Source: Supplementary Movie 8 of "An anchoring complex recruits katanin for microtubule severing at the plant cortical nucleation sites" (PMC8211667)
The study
The authors image fluorescently tagged proteins in living Arabidopsis thaliana cells, which lack centrosomes, to test what two conserved proteins, Msd1 (two forms, Msd1a and Msd1b) and Wdr8, do at the microtubules under the cell surface.

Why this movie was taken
It shows Wdr8-GFP, expressed from its native promoter, at the cortex of msd1a msd1b double mutant cells (probably cotyledon pavement cells); a companion movie shows wild type. Grey brightness is Wdr8-GFP signal; microtubules are not shown. The original confocal recording covered 302 s, one image every 2 s. The frames appear to be kymographs, not snapshots: horizontal is position along one line across the image, vertical is time (about 2 s per pixel row, probably running downward). Successive frames step that line from the top to the bottom of the image, so playing the movie moves through space, not time. Signal that stays in one place draws a vertical line. No clock or scale bar is printed.

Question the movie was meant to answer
How is Wdr8-GFP distributed at the cell cortex without Msd1a and Msd1b, and how long does any local signal last?

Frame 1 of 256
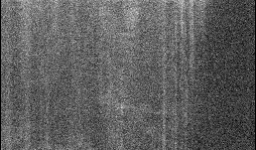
Plant cells have no centrosomes, so microtubules under the plasma membrane are nucleated from dispersed γ-tubulin complexes, mostly docked on the sides of existing microtubules. Other work shows that a daughter's minus end is often held at its nucleation site until katanin severs it free. In yeast and animals, Msd1 and Wdr8 family proteins work together at microtubule minus ends or centrosomes. Here both Msd1 forms are missing, so the experiment asks whether Wdr8-GFP can still gather at discrete cortical sites and, if so, how long it stays.

Along this first line, most Wdr8-GFP appears dispersed, probably as a cytoplasmic pool in the thin layer between membrane and vacuole: the signal is a grainy haze with broad, soft variations, dropping off at one side where there is probably little cytoplasm in focus. A few local enrichments persist as faint vertical streaks beside that drop. One lasts most of the roughly 300 s, while others fade after about one to two minutes. That is long for a typical nucleation event, so they could be stationary cytoplasm or autofluorescent organelles rather than Wdr8 at minus ends. Without a microtubule marker, and with only one line sampled, this frame cannot decide.

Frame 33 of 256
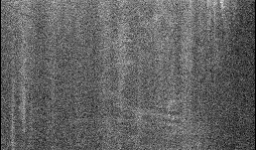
Across these neighbouring lines, Wdr8-GFP stays mostly dispersed in the thin cortical cytoplasm, but one brief, compact enrichment stands out. Beside the dim margin, about halfway through these lines, a sharp spot a few lines across appears at about 70 s and vanishes at about 135 s. Its small size, fixed position and roughly one-minute life make it the best candidate so far for Wdr8 at a nucleation site, although this line beside the cell's curved edge could also cross an unrelated speck.

Other signals last longer. A broad patch persists for essentially the whole recording, with two or three neighbours for much of it; all are gone in the current line, so this is probably a resting organelle group. In the current line, two narrower enrichments lie far from the dim margin: one lasts from about 65 to 265 s, the other from about 160 s to the end. Beside the dim margin, a bright spot fades within about 50 s.

A slanted band at about 210–245 s recurs over many lines. A cytoplasmic strand moving sideways would produce it, rather than transport on one microtubule.

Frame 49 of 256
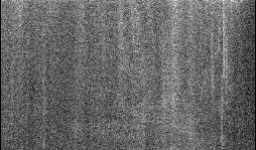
Narrow, stationary signals recur beside the dim margin in cells lacking both Msd1 forms, but nothing yet identifies them as Wdr8 held on microtubules. Several neighbouring lines cross such spots, so they form a speckled zone along the cell's curved edge. In the current line one is present from the start and dims sharply at about 155 s, leaving a fainter signal almost in place until the end; a neighbour lasts roughly 140 s, and a fainter spot toward the opposite margin appears by about 75 s and stays. Lifetimes cut off by the recording's ends are minimum values.

The dim zone also widens inward during the recording, so the focal section probably shifts slowly across the rounded cell edge. That could bring spots in or out without any binding or release, as could wall or organelle autofluorescence.

The slanted disturbance at about 210–240 s recurs in several lines, then weakens as a broad patch gives way to diffuse signal. Some narrow signals run straight through this region, suggesting they are anchored while the surrounding cytoplasm shifts. Most Wdr8-GFP is still dispersed.

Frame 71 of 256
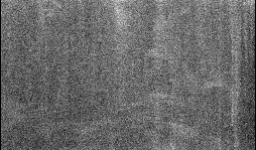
Wdr8-GFP still shows two behaviours without Msd1: most of it moves with the cytoplasm, while a minority stays put. Between these lines, two separate narrow enrichments on the dim-margin side each lasted almost the entire recording, and a small spot deep in the cell was lost after roughly 40–50 s. Local lifetimes therefore vary widely, and the longest are cut off by the recording itself.

In the current line, the clearest stationary signal is a broader band beside the margin, lasting nearly 300 s and narrowing late. Its width fits trapped cytoplasm or an organelle better than a single minus end.

Elsewhere, brief sideways-spread signals at about 105, 170 and 190 s last only 10 s or so, and a slanted band follows at about 250 s. The 105 and 190 s events recur at nearly the same times over many neighbouring lines, so each comes from something elongated across the lines, probably a cytoplasmic strand swinging through this plane. This supports movement of whole strands rather than Wdr8 repeatedly binding and leaving microtubules.

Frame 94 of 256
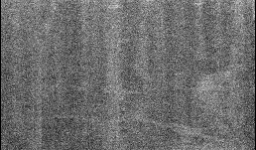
Most Wdr8-GFP here still follows the cytoplasm. The brief signal near the margin at about 170 s was only the edge of something larger: over these neighbouring lines it widens into a patch that, in the current line, lasts from about 140 to 210 s. Its onset is slanted, earliest beside the margin and later further inward over some 20 s, as expected if a cytoplasmic strand were pulled sideways into the cell and rested there. At about 240–275 s a second band slopes the opposite way, so strands probably shift in different directions at different times, which argues against steady transport along one microtubule.

Stationary signal persists too. A central band now lasts almost the full recording; its width suggests a strand running across these lines. Between these lines, a narrow enrichment on the side away from the dim margin ran from about 90 s to the end but spanned only a few lines. On that same side, a compact spot appeared abruptly at about 270 s and was still bright at the end. It is the brightest spot so far, so a rare Wdr8 cluster without Msd1 is possible, though a passing organelle could look the same.

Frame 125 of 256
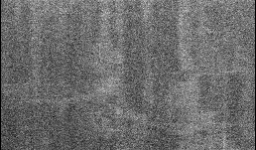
Wdr8-GFP is also found in larger bodies that rest for a minute or more and then move, as expected of cytoplasmic pockets or organelles. Between these lines, a broad, bright band near one margin shifts sideways in the first 20–30 s, stays put until about 95 s, then drifts back by about 140 s. The current line catches a fainter part of it, followed by a wider, diffuse band. The central band, which I called stationary, also bends here: at about 170–205 s it sweeps away and thins toward the opposite margin, as a cytoplasmic strand would if a side branch were drawn out. It is mobile cytoplasm rather than Wdr8 held at a minus end.

A few much narrower signals stay in place. One is clear from about 150 s to the end, but is gone within a few lines; another, fainter, lasts about 75 s beside the drifting band. They remain the better candidates for Wdr8 retained without Msd1, though they are few and faint, and their attachment to microtubules is untested.

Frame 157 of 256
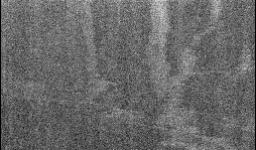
Cytoplasmic movement, rather than retention at fixed sites, explains most of the Wdr8-GFP signal in these lines. A bright, wide body stays nearly still for about 90 s, then dims. A second begins nearer the margin, rests for about 40 s, drifts inward quickly, pauses at about 95–135 s, and meets the first by about 170–190 s, leaving a broad, diffuse band. Each spans many lines as well as a wide stretch of this one, so these are rounded bodies, better explained as organelles or cytoplasmic pockets than as Wdr8 on a single minus end, though bodies crossing at different depths could look the same.

Several preceding lines also change abruptly at about 146–150 s: some patches appear while another ends, yet signal on the opposite side runs on. A thin slanted streak joins these changes, running inward from the margin within some 15 s. This is what a cytoplasmic strand sweeping across the lines would leave, and a focus jump should have altered the whole line. Another thin, nearly simultaneous streak crosses the opposite side at about 200 s, probably a second strand lying almost along the line. No narrow, long-lived spot stands out clearly in the current line.

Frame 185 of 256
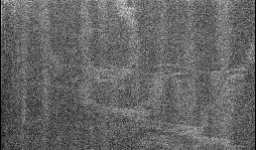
Cytoplasmic rearrangement still dominates: the slanted signals seen separately in earlier lines now join into one front. It starts beside a broad, long-lasting band at about 200 s and takes some 85 s to cross more than half the line, so the strand behind that band is probably moving bodily sideways. A body that drifted during the first 45 s also gives way to a sideways spread at about 135–160 s. Several broad signals change at nearly the same time, while two near one margin run on. That regional response favours moving strands over a focus jump across the whole image.

Between these lines, much narrower Wdr8-GFP signals stayed fixed. Close to that margin, the clearest lasted from the start to about 270 s and a neighbour for about 150 s. A more telling one lay in the middle of the cell, away from the margin: it spanned about three lines, appeared by about 20–30 s and lasted until about 240 s while the broad signals around it shifted. It is among the better candidates for Wdr8 anchored without Msd1, but a stationary organelle could look the same.

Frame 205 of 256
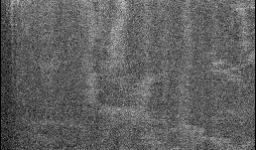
Moving cytoplasm probably still carries most of the Wdr8-GFP. Across the intervening lines, a broad central body stays bright for roughly the first 130 s, then gives way to thin streaks that cross more than half the line almost at once at about 130–155 s. A cytoplasmic strand lying nearly along the line would appear everywhere at once as it swept past, so these streaks need no fast flow or coordinated binding. In the current line the central body drifts slightly toward the dim margin and fades by about 140 s, and a separate patch brightens further inward at about 150–200 s. One pocket may have been displaced, or a different one entered. The long slanted front is now split into a piece at about 220 s and another at about 250–285 s; the second begins as a neighbouring, nearly stationary band fades, as if held cytoplasm were swept off.

Near the dim margin, two narrow signals stayed fixed a few lines ago, one from about 40 s to the end. Further inside, another compact spot lasted from about 115–150 s almost to the end. Each vanished within a few lines, so they are small candidates for Wdr8 held without Msd1, although resting organelles remain possible.

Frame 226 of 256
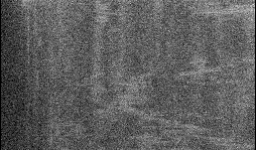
Wdr8-GFP-rich cytoplasm appears to arrive at the centre in a quick step, rest, then leave. In the lines just before this one, a broad central body holds until about 135 s. At about 150 s a thin streak curves in from the side facing the opposite margin, its signal then rests for about 50 s, and the slanted front starts from the same region at about 215 s. This favours a second mass arriving, probably a strand, over my suggestion that the first was displaced. In the current line the early body has nearly gone, but the resting patch and outgoing front remain. Another band moves inward from the opposite margin at about 120–150 s. Strands thus shift both inward and outward; because a sideways-moving strand draws the same slope as material flowing along the line, these slopes do not give the direction of streaming.

Beside the dim margin, a narrow signal stays fixed for roughly the first 130 s, and fainter ones appear later, farther inward, as the edge of the dim zone itself creeps inward. They could be small sites holding Wdr8 without Msd1, but resting organelles or a slow shift of the focal section are not excluded.

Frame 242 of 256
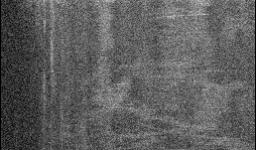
Small, fixed Wdr8-GFP signals are clearest in this interval, though their identity is still open. A few lines back, a sharp spot well inside the cell lasted from the start to about 210 s and stayed straight while the broad signal around it changed; it spans only about three lines. This favours a small anchored structure, though it outlasts what a single nucleation event would be expected to need, and an immobile organelle remains possible.

Beside the dim margin, one spot in the current line lasts about 175 s, brightest at about 75–140 s. Its neighbour appears at about 40–65 s, disappears, then returns at about 145 s and persists, weakening. That could be the same site being reoccupied. However, the first spot shifts slightly and dims at nearly the same time, and the dim zone widens inward through the recording, so a small movement or focus shift may have carried one partly out and the other in. Fainter spots farther inside, after about 200 s, fit that too.

The remaining Wdr8-GFP is still diffuse: the central signal spreads at about 150–200 s before the slanted front leaves, probably as a cytoplasmic strand shifts sideways.

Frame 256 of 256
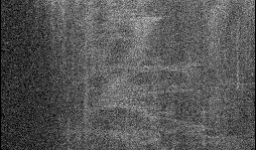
These last lines end with Wdr8-GFP mostly dispersed, probably in cytoplasmic strands that shift sideways, and only a few narrow fixed signals. Beside the dim margin, one spot persists through most of the recording in one line. In a nearby line, another lasts about 200 s, and signal returns slightly to one side at about 260 s; both are gone from the current line. Near the opposite margin, a new thin signal appears at about 60 s, strengthens, then stops sharply at about 175–180 s. The sideways streak at about that time lies nearer the centre and does not clearly reach it, so local loss of Wdr8, a small shift or focus change all remain possible.

Stationary organelles or autofluorescence could also explain these signals. The companion wild-type movie makes them less convincing: similar fine speckle lines that cell's edge, but bright compact puncta are also scattered across its interior, roughly nine at a time and typically lasting about 70 s. Such puncta are nearly absent here. In one cell of each genotype, and without a microtubule marker, that fits Wdr8 needing Msd1 to gather at cortical sites.

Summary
Cortical microtubules in plants arise from dispersed γ-tubulin complexes. In fission yeast and vertebrates, Msd1 and Wdr8 act together at spindle pole bodies or centrosomes; in Arabidopsis they are reported to reach nucleation sites just after γ-tubulin complexes and to hold the daughter's minus end (PMC10095862). In this msd1a msd1b cell region, most Wdr8-GFP stayed dispersed. Because successive frames step through space, times here refer to the roughly 302 s within each kymograph.

Read together, the lines rebuild an image of the cell: a fine cytoplasmic network, rounded bodies and long cytoplasmic strands, bounded by two curved cell edges. In frame 157, one body stayed nearly still for about 90 s, while another drifted inward and met it by about 170–190 s. A strand swept in from one side at about 130–155 s, and the central strand moved sideways from about 200 s until 275–285 s, drawing the slanted front. A minority of narrow signals stayed fixed, from tens of seconds to nearly the full recording. Signal fell by about 30%, probably by bleaching, and the in-focus region shrank at both edges, so the focal section probably drifted; both could alter apparent lifetimes.

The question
Without either Msd1, Wdr8-GFP is mainly diffuse in mobile cytoplasm (frames 71, 157 and 205), with a few narrow fixed signals lasting from about 40 s to nearly 300 s, the longest being minimum values. Most lie in speckled zones along the cell edges (frames 1, 49 and 242). Similar speckle appears in the wild-type companion movie and in Msd1a-GFP cells lacking Wdr8, so it is weak evidence for Wdr8 on microtubules.

The wild-type cell also has bright, stationary puncta scattered across its interior: about nine at a time, with a median life near 70 s. At the same brightness threshold the mutant interior has almost none. This supports loss of stable Wdr8 recruitment without Msd1. It is one cell of each genotype, without a microtubule marker, and weak or brief binding could be lost in noise.

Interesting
First, a few compact spots do appear without Msd1: one of about 65 s beside an edge (around frame 15), one very bright from about 270 s (frames 73–74), and long-lived ones inside the cell (frames 168, 200 and 237). They could be residual Wdr8 sites, organelles or autofluorescence. My confidence in Wdr8 anchoring is low. Imaging non-transgenic mutants, then Wdr8-GFP with microtubule, γ-tubulin complex and organelle markers, would separate these.

Second, rounded bodies rest, move quickly and appear to merge (frame 157). They may be cytoplasmic pockets, or organelles concentrating Wdr8-GFP. Similar bodies and strands occur in the wild-type movie, so they do not depend on losing Msd1. I am confident that they move, less so about the cause. Free GFP and organelle markers, with and without latrunculin B, would test this.

Third, distant signals change nearly together at about 130–155 s, and a front follows after 200 s (frames 205 and 256). Long strands lying along or across the lines and moving sideways explain both without a cell-wide switch. My confidence in strands is high, and in what moves them low; actin–myosin activity, vacuole movement or light stress are possible. Fast volumetric imaging with tonoplast and actin markers, at several light doses, would distinguish these.

